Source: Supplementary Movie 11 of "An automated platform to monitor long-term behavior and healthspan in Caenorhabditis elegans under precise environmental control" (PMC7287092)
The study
The authors built an automated system that keeps single C. elegans in microfluidic chambers under controlled temperature and food, and films each worm repeatedly from the L4 larval stage to the end of its life, to measure behaviour and lifespan in different genotypes and conditions.

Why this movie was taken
It is one of three example time-lapses, each of a different daf-16(mu86) worm (insulin/IGF-1 pathway mutant). The worm is alone in a circular chamber 1.5 mm across, with bacterial food flowing through. It was kept at 20 °C and food level OD600 10 from L4 to Day 1 of adulthood, then at 25 °C and OD600 5 from Day 2. A compound (C22) prevents viable progeny. Single panel, monochrome camera, red LED light, no fluorescent marker. The movie joins short clips from successive ages, recorded at 14 frames per second and shown at twice the speed; a printed label gives stage or day of adulthood (first "L4", last "Day 16 Adult"). No scale bar.

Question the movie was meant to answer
How do the movement and appearance of one daf-16 worm compare between ages?

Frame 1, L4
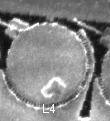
This animal is a single C. elegans hermaphrodite at the last larval stage, and its movement depends on a simple neuromuscular circuit. Cholinergic motor neurons contract the body-wall muscle on one side while GABAergic neurons relax the other. The resulting bends push against the fluid and against the cuticle and internal pressure that keep the body springy. The pharynx pumps in bacteria carried by the flow, fuelling growth and, later, egg production.

The mu86 deletion removes DAF-16/FOXO, the transcription factor that insulin/IGF-1 signalling normally restrains. Other work shows that DAF-16 drives stress-resistance and maintenance genes and that worms lacking it are short-lived. Following one individual into adulthood asks how long its movement and body integrity hold up; without a wild-type animal here, the movie alone cannot assign any decline to the mutation.

At L4 the worm is slender and evenly bright by light scattering, with a body length about half the chamber's width, as expected before adult growth. It bends sharply in two places toward the same side, with one end hooked, so its muscles can hold strong curvature. This is probably a swimming bend or a turn, but one frame cannot show speed or distinguish head from tail.

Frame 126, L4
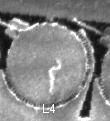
The worm curls one end into a closed loop against its midbody, holds it, then unwinds, so its muscles can both sustain a deep bend and release it. The loop forms early and keeps nearly the same shape for roughly three seconds of real time, if every recorded frame is played. The looped end then swings outward, and the body finishes with bends on opposite sides, its midpoint shifted slightly toward the chamber's centre.

A hold this long argues against the swimming bend suggested earlier, since swimming worms typically bend back and forth about once or twice a second. It fits an omega-like turn or a pause in a coiled posture better. In other work, head motor neurons such as SMD and RIV drive omega turns, biased ventrally. Release probably comes from activity shifting to muscle on the opposite side, helped by elastic recoil. The freely swinging end is probably the head, but its identity is not resolved.

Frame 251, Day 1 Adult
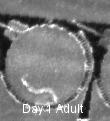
The worm has grown and is now resting: as a Day 1 adult, it holds one shallow S-shaped posture throughout this clip. Its body is roughly a third longer than at L4, now around two-thirds of the chamber's width, consistent with post-larval growth driven by feeding, enlarging body cells and the developing germline. A faint patch that was absent at L4 lies between the trunk and the wall. It could be the first laid eggs or settled bacteria, since single eggs cannot be resolved.

The two bends stay in place for about eight seconds of real time, with no wave travelling along the body, so its locomotor circuit is producing no visible undulation. Only the thin end changes noticeably, tilting slightly and varying in brightness, which could be weak head searching or a tapered tail lifting in and out of focus. This is probably a quiescent bout. In other work, adults confined in microfluidic chambers switch spontaneously into sleep-like bouts, and gentle flow increases them (PMC6834590). Pumping and arousability cannot be judged here, so sleep remains a guess. At this age, immobility in one short clip is weak evidence for decline.

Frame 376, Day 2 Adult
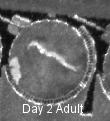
The worm is active again on Day 2, passing a slow bend along its body, so the stillness on Day 1 was a reversible pause. Its bends had already begun to sharpen in the last instant of the Day 1 clip. One end now starts bent toward one side, curls progressively to the other over roughly six seconds of real time, then flips back by the last frame. As the new bend deepens, the older one flattens and shifts toward the opposite, tapered end. A bend that starts at one end and travels away fits forward undulation, making the mobile end probably the head. Gaps between frames could hide faster strokes.

The main new feature is a bright, compact mass against the wall, covering about 4% of the chamber and much larger than the faint Day 1 patch. Its timing fits the onset of egg laying: C22 stops eggs from hatching (PMC10544340), so a laying worm should leave an egg pile. Clumped bacteria remain possible, because no single egg is resolved.

The worm barely advances, so it is probably foraging or gaining little thrust. Its activity cannot be credited to age, because warming to 25 °C and halved food came the same day. At about three-quarters of the chamber width, the body appears slightly longer, consistent with continued early-adult growth.

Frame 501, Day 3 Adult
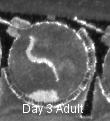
On Day 3 the worm makes its strongest movements so far, undulating in bursts and then settling into a nearly fixed posture. It begins in a shallow S, straightens within about a second of real time, and keeps its front half almost straight while only the half nearer the tapered end stays bent. After about two and a half seconds a burst follows: the head end curls to one side, then the other, then back, one full cycle in roughly two seconds. Each bend travels toward the tapered end, which is forward undulation and supports the earlier head assignment. The tapered end is drawn in by about a third of the chamber's width, and the trunk shifts headward by about a quarter, although the head tip gains little because the body also folds into a deep S.

For the last three seconds the midbody and tail region hold their bends while the head end uncurls and its tip turns the other way. Head muscles are innervated in finer subdivisions than body muscles, so this is probably head searching during a locomotor pause, perhaps dwelling on food.

The mass at the wall is nearly twice its Day 2 size, as expected if it is an accumulating pile of unhatched eggs. Conditions match Day 2 and bending is deeper, so this clip shows no motor decline. Body length is little changed, suggesting that growth is slowing.

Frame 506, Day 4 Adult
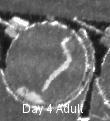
On Day 4 the worm can still shape its body with localized muscle contraction, holding two opposite bends: a tight one close to one end and a broader one near midbody. The rest of the body is almost straight. Muscle on opposite sides is therefore probably contracting in neighbouring regions, and the cuticle and internal pressure still keep the body extended. Bends this uneven could be a wave just starting at the head, a reorientation or a held pause, and this single posture cannot show which. The change from the Day 3 S-shape spans a day, so it is not one movement.

Both ends narrow, and the sharply bent one seems to fade into a thin tip, so the head cannot be assigned here.

Body length, at roughly four-fifths of the chamber's width, is close to Day 3, supporting the idea that growth is slowing. The body shows no obvious thinning or shrinkage, but neither this nor posture can establish that speed or muscle strength is preserved.

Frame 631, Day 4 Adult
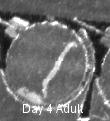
On Day 4 the worm is active mainly at one end, probably searching with its head while gaining no visible forward progress. The sharply bent end first straightens, turns back, then reverses again, and finishes hooked toward the side it began on, over about nine seconds of real time if every recorded frame is played. One bend formed there lies progressively farther along the body, which fits forward undulation and makes this end probably the head, settling what the last note left open. Faster strokes could be missed between frames.

The midbody bend deepens early, then flattens until the trunk is nearly straight, while the opposite end takes up a bend and largely keeps it. Head muscles are therefore still alternating sides, but the wave fades in the trunk. Weak coupling to trunk motor neurons, or descending signals favouring dwelling on food, could explain this. Because the trunk bent deeply moments earlier, muscle failure is unlikely, and similar head movements during a pause occurred on Day 3.

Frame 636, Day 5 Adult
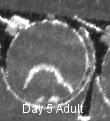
On Day 5 the worm still bends most of its body at once: its trunk forms one broad arch, with a shallow opposite bend toward one end. Muscle along the inside of the arch is probably contracting while the opposite side relaxes, with the pattern reversing near that end. On Day 4 the trunk ended nearly straight, so this deep trunk bend supports the view that the fading wave then was a temporary activity state rather than failing muscle. The two postures come from different days, so they are not one stroke, and this arch could be a passing undulation, a turn or a held pause.

One end narrows to a fine point and the other looks blunter, making the pointed end tentatively the tail.

Body length, about nine-tenths of the chamber's width, is perhaps slightly greater than on Day 4, though that difference is near the measurement error. The body shows no clear shrinkage or thinning, but one posture cannot show whether speed is preserved.

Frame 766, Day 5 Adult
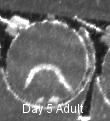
On Day 5 the worm is mostly paused, holding its trunk in the same broad arch for about nine seconds of real time if every recorded frame is played. The arch neither travels nor flips, which argues against the passing undulation left open earlier. Fast strokes could fall between frames, but returning to this shape each time is unlikely. The body's elasticity would tend to straighten it, so muscle along the inside of the arch is probably keeping low, steady tone, though contact with the chamber could help.

The worm is not completely still: all parts of the body, including both ends, shift by about 1 to 3% of the chamber's width while the chamber stays fixed. The clearest change in shape is at the end thought to be the head, where the shallow opposite bend shifts slightly, then flattens until that side is almost straight. This supports the head assignment only weakly, because both ends now look tapered and both move a little.

Low motor drive while dwelling on food, or a sleep-like bout, could explain the pause. Day 1 was similarly still and activity returned, so this clip alone does not show ageing decline. The mass by the wall has broken into two pieces and shrunk to about a third of its Day 3 area, as expected if egg laying is tailing off and the flow is removing eggs.

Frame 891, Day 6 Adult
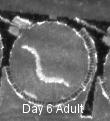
On Day 6 the worm is again in a low-activity state, holding two opposite trunk bends in an S for about seven seconds of real time if every recorded frame is played. The bends deepen modestly, drawing the two ends closer together, but they neither reverse nor travel clearly along the body. Muscle on opposite sides of neighbouring regions is therefore probably keeping steady tone and contracting slightly more, without a propagating wave.

One end makes small back-and-forth tip turns, which fits weak head searching as on Days 3 and 4. The opposite, finely tapered end is drawn inward and is probably the tail. The whole S shifts by less than a tenth of the chamber's width, through slow creeping or the food flow.

Unlike the single arch on Day 5, this posture needs side-alternating muscle activity, so that patterning persists. Body length is about unchanged. Two quiet clips in a row could be early decline, but quiescence on Day 1 shows that short samples cannot settle this.

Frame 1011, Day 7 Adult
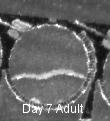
On Day 7 the worm is quieter and straighter than in any earlier clip, holding one shallow S for about eight seconds of real time if every recorded frame is played. No wave travels along its trunk. One tip makes small, repeated nods to either side, which fits weak head searching, although both ends taper and the head is not certain. The rest of the body shifts by only 1 to 2% of the chamber's width.

The cuticle and internal pressure tend to straighten the body, so these shallow bends need less side-biased muscle contraction than the deep S of Day 6. Motor drive to the trunk is therefore probably low. Sleep is not specially favoured by this straight posture: larval sleep brings relaxation, but adults asleep in microfluidic chambers were on average more curved than when swimming (PMC6834590). Satiety or early neuromuscular decline would fit as well.

This is the third quiet clip in a row, under nominal conditions unchanged since Day 2, so a real drop in activity is becoming more plausible, though still unproven. Body length is nearly the full chamber width, so the worm has not visibly shrunk; the nearby walls might also limit its bending.

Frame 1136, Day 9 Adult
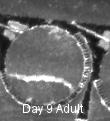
On Day 8 the worm is almost at rest but still moving very slowly: its muscles hold a sharp hook near one end while the trunk gradually loses its slight curve and the hooked tip slides along the wall. The shift is smooth and small, about 1% of the chamber's width along most of the body over eight seconds of real time if every recorded frame is played, while the chamber itself stays fixed. No undulation passes along the body, and the head nods of Day 7 are not evident. Slowly changing muscle tone probably drives the creep, although elastic recoil or flow could too. Local tone on the inside of the hook probably keeps it bent, although the hooked end lies close to the wall, which could brace it. A bend this sharp makes it less likely that confinement explained the straighter Day 7 posture.

By Day 9 the trunk is nearly straight, with one end curving. The worm has therefore changed posture between days, probably through intermittent activity missed by the clips. Four quiet clips in a row strengthen the case for falling activity, but do not separate ageing from quiescence. The body scatters more light on Day 9, but the surroundings also show higher contrast, so this need not be tissue change.

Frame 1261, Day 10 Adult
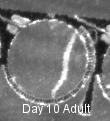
On Day 9 the worm is still, its trunk nearly straight and one end curved, with no part of the body moving detectably over about eight seconds of real time if every recorded frame is played. This is the fifth quiet clip in a row and the first since Day 5 without even slow creep or small tip movements. A lasting fall in spontaneous activity is now more likely than one chance rest, but deep quiescence, weak motor drive and failing muscle would look alike without a stimulus.

By Day 10 the worm lies almost crosswise to its Day 9 position, in a shallow S with one tip against the chamber wall. It has probably moved under its own power between clips, although flow could have swung a limp body around. Body length is close to nine-tenths of the chamber's width, perhaps slightly below Day 7, so any shrinkage is slight and near measurement error. The body appears less bright than on Day 9, which weakens the idea of steadily increasing tissue scatter.

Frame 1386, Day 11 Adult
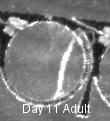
On Day 10 the worm holds its shallow S motionless for about seven seconds of real time if every recorded frame is played, so neither its trunk nor its tips show detectable muscle activity. This sixth quiet clip in a row further strengthens the case for a lasting fall in spontaneous movement.

By Day 11 the worm lies almost where it was, with the same tip still against the wall, whereas it had reoriented between Days 9 and 10. The only clear posture change is that the bend near the opposite end has flattened. Slight muscle activity could have done this, but so could loss of tone, with the cuticle and internal pressure straightening the body, or flow pushing it. Roaming between clips has therefore probably declined, although the worm could have moved and returned.

Its body is still bright and not obviously shrunken, so severe weakness, deep quiescence and death remain possible without a stimulus. Material now beside the flattened end hides its tip, so small length changes cannot be judged.

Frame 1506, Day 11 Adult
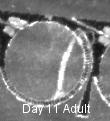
The worm stays motionless through the Day 11 clip, for at least seven seconds of real time if every recorded frame is played. Neither its trunk nor the visible tip bends, and its outline changes no more than the flicker between frames, so the locomotor circuit is producing no detectable contraction. This is the seventh quiet clip in a row. The flattening noted since Day 10 is not continuing at a visible rate.

The almost straight trunk needs little or no active muscle tone, because the cuticle and any remaining internal pressure could hold it extended. The material beside the other end also stays put, so it is probably stuck to the worm or wall, perhaps as clumped bacteria. Both ends lie close to the wall, which may keep the flow from shifting the body.

The body remains bright and intact in outline, but pumping cannot be resolved, so deep quiescence, severe weakness and death still cannot be separated.

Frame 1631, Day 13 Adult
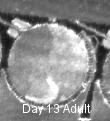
On Day 12 the worm is once more still, holding one broad, shallow arch for about six seconds of real time if every recorded frame is played, the eighth quiet clip in a row. However, it has left its Day 11 position, and the material once beside its tip seems to stay near the wall, so it was probably not attached to the worm.

By Day 13 the worm has changed again, from the arch to a sharp hook. Because the body's elasticity opposes such a bend, muscle contraction is the likelier cause, making death by Day 11 less likely; flow or the wall could still have folded a limp body. Intermittent movement between clips therefore probably persists.

The worm's visible length falls from roughly 0.85 to 0.7 of the chamber's width. Shrinkage is possible, but the bend and the brighter chamber may hide a tip. That patchy brightening probably reflects accumulated bacteria.

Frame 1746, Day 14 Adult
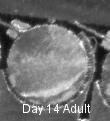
On Day 13 the worm holds its sharp hook without detectable movement for about seven seconds of real time if every recorded frame is played, the ninth quiet clip in a row. Steady muscle tone on the inside of the hook probably resists the body's elasticity, though wall contact or surrounding bacteria could brace it.

By Day 14 the hook has opened into a broad arch along the chamber wall, close to the place and shape held on Day 12. Muscle relaxation with elastic recoil, or a renewed bout of movement, could explain this. Bending and reopening on successive days favours a living worm moving between clips, but coming to rest along the same stretch of wall is also what flow would do to a limp body.

The worm's visible length is back to nearly nine-tenths of the chamber's width, so the shortening on Day 13 was probably hidden or foreshortened body rather than lasting shrinkage. The chamber haze is fainter than on Day 13 and the whole scene is dimmer. The worm, however, now stands out above the haze only about half as strongly as on Day 12, more than the dimming of the device would explain, so its tissue may be scattering less light.

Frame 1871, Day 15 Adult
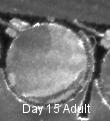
On Day 14 the worm holds its broad arch along the chamber wall without detectable movement for about eight seconds of real time if every recorded frame is played, the tenth quiet clip in a row. Neither the trunk nor either visible end bends, so any remaining motor output is too weak or too rare to show here.

By Day 15 the arch is almost unchanged, whereas the worm had changed shape between Days 12, 13 and 14. The intermittent movement inferred from those changes has therefore probably become rarer or stopped. Severe weakness and death are now stronger possibilities, but the worm could have moved and returned, and an untested resting animal would look similar.

The body itself has become dimmer, by about a tenth since Day 14, although the device around the chamber has not, and its inner edge now merges with the haze. Tissue breakdown could reduce its scattering, as happens in dead worms, but bacteria gathering beside it would also blur the edge. Length shows no clear shrinkage.

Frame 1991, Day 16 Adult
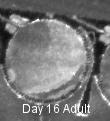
The worm is probably dead or close to it: it stays motionless through the Day 15 clip, about seven seconds of real time if every recorded frame is played, and lies in nearly the same arch on Day 16. This is the eleventh quiet clip in a row. The whole scene shifts slightly between days, but the worm keeps its place against the wall, so this is not locomotion.

The same broad arch has now appeared on Days 14, 15 and 16, so the repositioning inferred around Days 12 to 14 has probably ended. Patches of haze, probably bacterial film, also keep their pattern overnight, as expected if no worm is stirring them. Short lives are known for daf-16 mutants, especially at 25 °C, so death would fit.

The body shows no clear fragmentation or shrinkage, and its cuticle could preserve the outline after death. Without a stimulus or visible pumping, profound weakness cannot be excluded.

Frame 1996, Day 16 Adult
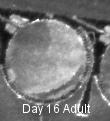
The worm remains motionless within the Day 16 clip, the twelfth quiet clip in a row, so its body-wall muscles still produce no detectable contraction. Its arch keeps the same curve and place along the wall, and the probable bacterial haze changes no more than frame-to-frame flicker. This fits death or near-death. Because a dead worm's cuticle can hold its shape, and pumping cannot be resolved, neither the time of death nor death itself can be fixed. Both ends blend into the wall and haze, so subtle shrinkage or tissue breakdown cannot be judged either.

Across the movie, this individual bent actively on Days 2 to 4, made only small shifts and tip movements on Days 5 to 8, and showed no movement within any clip from Day 9. It probably repositioned intermittently until about Day 14, then kept one posture as its body dimmed. That sequence suggests locomotor output became infrequent well before it ceased, with no clear loss of body size. The short clips could miss activity, and without a wild-type worm in this movie the decline cannot be assigned to loss of DAF-16.

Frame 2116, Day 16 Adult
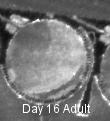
The worm still shows no movement as the Day 16 clip continues, so its stillness now extends by about eight more seconds of real time if every recorded frame is played. Its arch keeps the same curve and contact with the wall, and the haze beside it changes only by flicker, so neither contraction by the worm nor fluid stirring is evident.

The longer window makes a brief rest between bends less likely, but it cannot separate death from profound weakness. In other work, very old worms that no longer crawl may still twitch the head or respond only when touched. Both ends here blend into the wall and haze, and no touch is known to have been given, so such residual activity could be missed.

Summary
Motor neurons drive alternating contraction of the worm's body-wall muscles, and the cuticle and internal pressure resist each bend. At L4 the worm coiled deeply, held the coil for about three seconds, then unwound. It rested on Day 1 and bent actively on Days 2 to 4. Bending was strongest on Day 3, when head-to-tail bends of about two seconds per cycle shifted its trunk headward by about a quarter of the chamber's width; Days 2 and 4 brought little progress. Its length rose from about half the chamber's width at L4 to about four-fifths by Day 4, consistent with growth, and nearly the full width by Day 7. A bright mass, probably unhatched eggs, appeared beside the wall on Day 2, was largest on Day 3 and then shrank.

From Day 5 every clip was quiet. On Days 5 to 8 the worm still made small shifts, tip movements or a slow creep; from Day 9 nothing moved within a clip. Posture still changed between some days until Day 14, so the worm probably moved occasionally between clips. From Day 14 to Day 16 it kept one arch along the wall and its body dimmed. Its locomotor output therefore probably became infrequent well before it ceased. Death is likely by the end but unproven here.

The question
The movie answers the question partly. Movement differs clearly between ages: the L4 and Day 2 to 4 clips show strong bending, Days 5 to 8 show held postures with slight movement, and Days 9 to 16 show no detectable movement. Day 1 was also still, so one quiet clip does not show ageing; the long run of quiet clips does the work.

Appearance changes in three ways. The worm grows from L4 to Day 7 without definite later shrinkage. The probable egg mass marks a reproductive period peaking around Day 3. Late in life haze fills the chamber by Day 13, and on Days 14 and 15 the body loses brightness beyond any dimming of the device, so it stands out only about a third as strongly on Day 15 as on Day 12.

Companion movies give limited context. A wild-type worm under the same conditions (Supplementary Movie 1) still bent visibly within its Day 17 and 18 clips, about ten days after this worm's last visible motion. One animal of each kind, short clips and the Day 2 change in conditions prevent attributing the difference to daf-16 loss or dating death. In other work, daf-16(mu86) worms are short-lived but only slightly lower in overall physical performance (PMC4656132).

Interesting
First, on Days 3, 4, 6 and 7 one end, probably the head, kept moving while the trunk held its posture or its wave faded. Trunk drive may weaken before head drive, or the worm may be dwelling on food. Confidence is moderate for the pattern and low for the cause. Calcium imaging of head and trunk muscle with age, with and without food, would test it.

Second, the worm changed posture between days although its clips were still, notably from Day 9 to 10 and Days 11 to 14. Rare movement bouts are moderately likely: another daf-16 worm (Supplementary Movie 12) was motionless in its Day 10 and 11 clips yet moved again on Days 12 and 13. Flow could also move a limp body, and this worm returned on Day 14 to nearly its Day 12 place. Continuous recording, gentle stimulation and a dead-worm control would separate these.

Third, the mass at the wall lasted from Day 2 to about Day 8, growing from about 4% of the chamber's area on Day 2 to nearly twice that on Day 3 and falling to about a third of the peak by Day 5. Similar masses appear around Day 2 in the other daf-16, a wild-type and a daf-2 worm, and are absent at L4. C22 blocks hatching (PMC10544340), so unhatched eggs laid during the reproductive period and later washed out are the likeliest explanation, with moderate confidence; clumped bacteria are the alternative. The late haze is probably a bacterial film left by reduced stirring or feeding. Both daf-16 worms combine haze, a dimmer body and stillness from Day 14, which could mark death and tissue breakdown, but confidence is low. Higher magnification, labelled bacteria and worm-free chambers would test this.

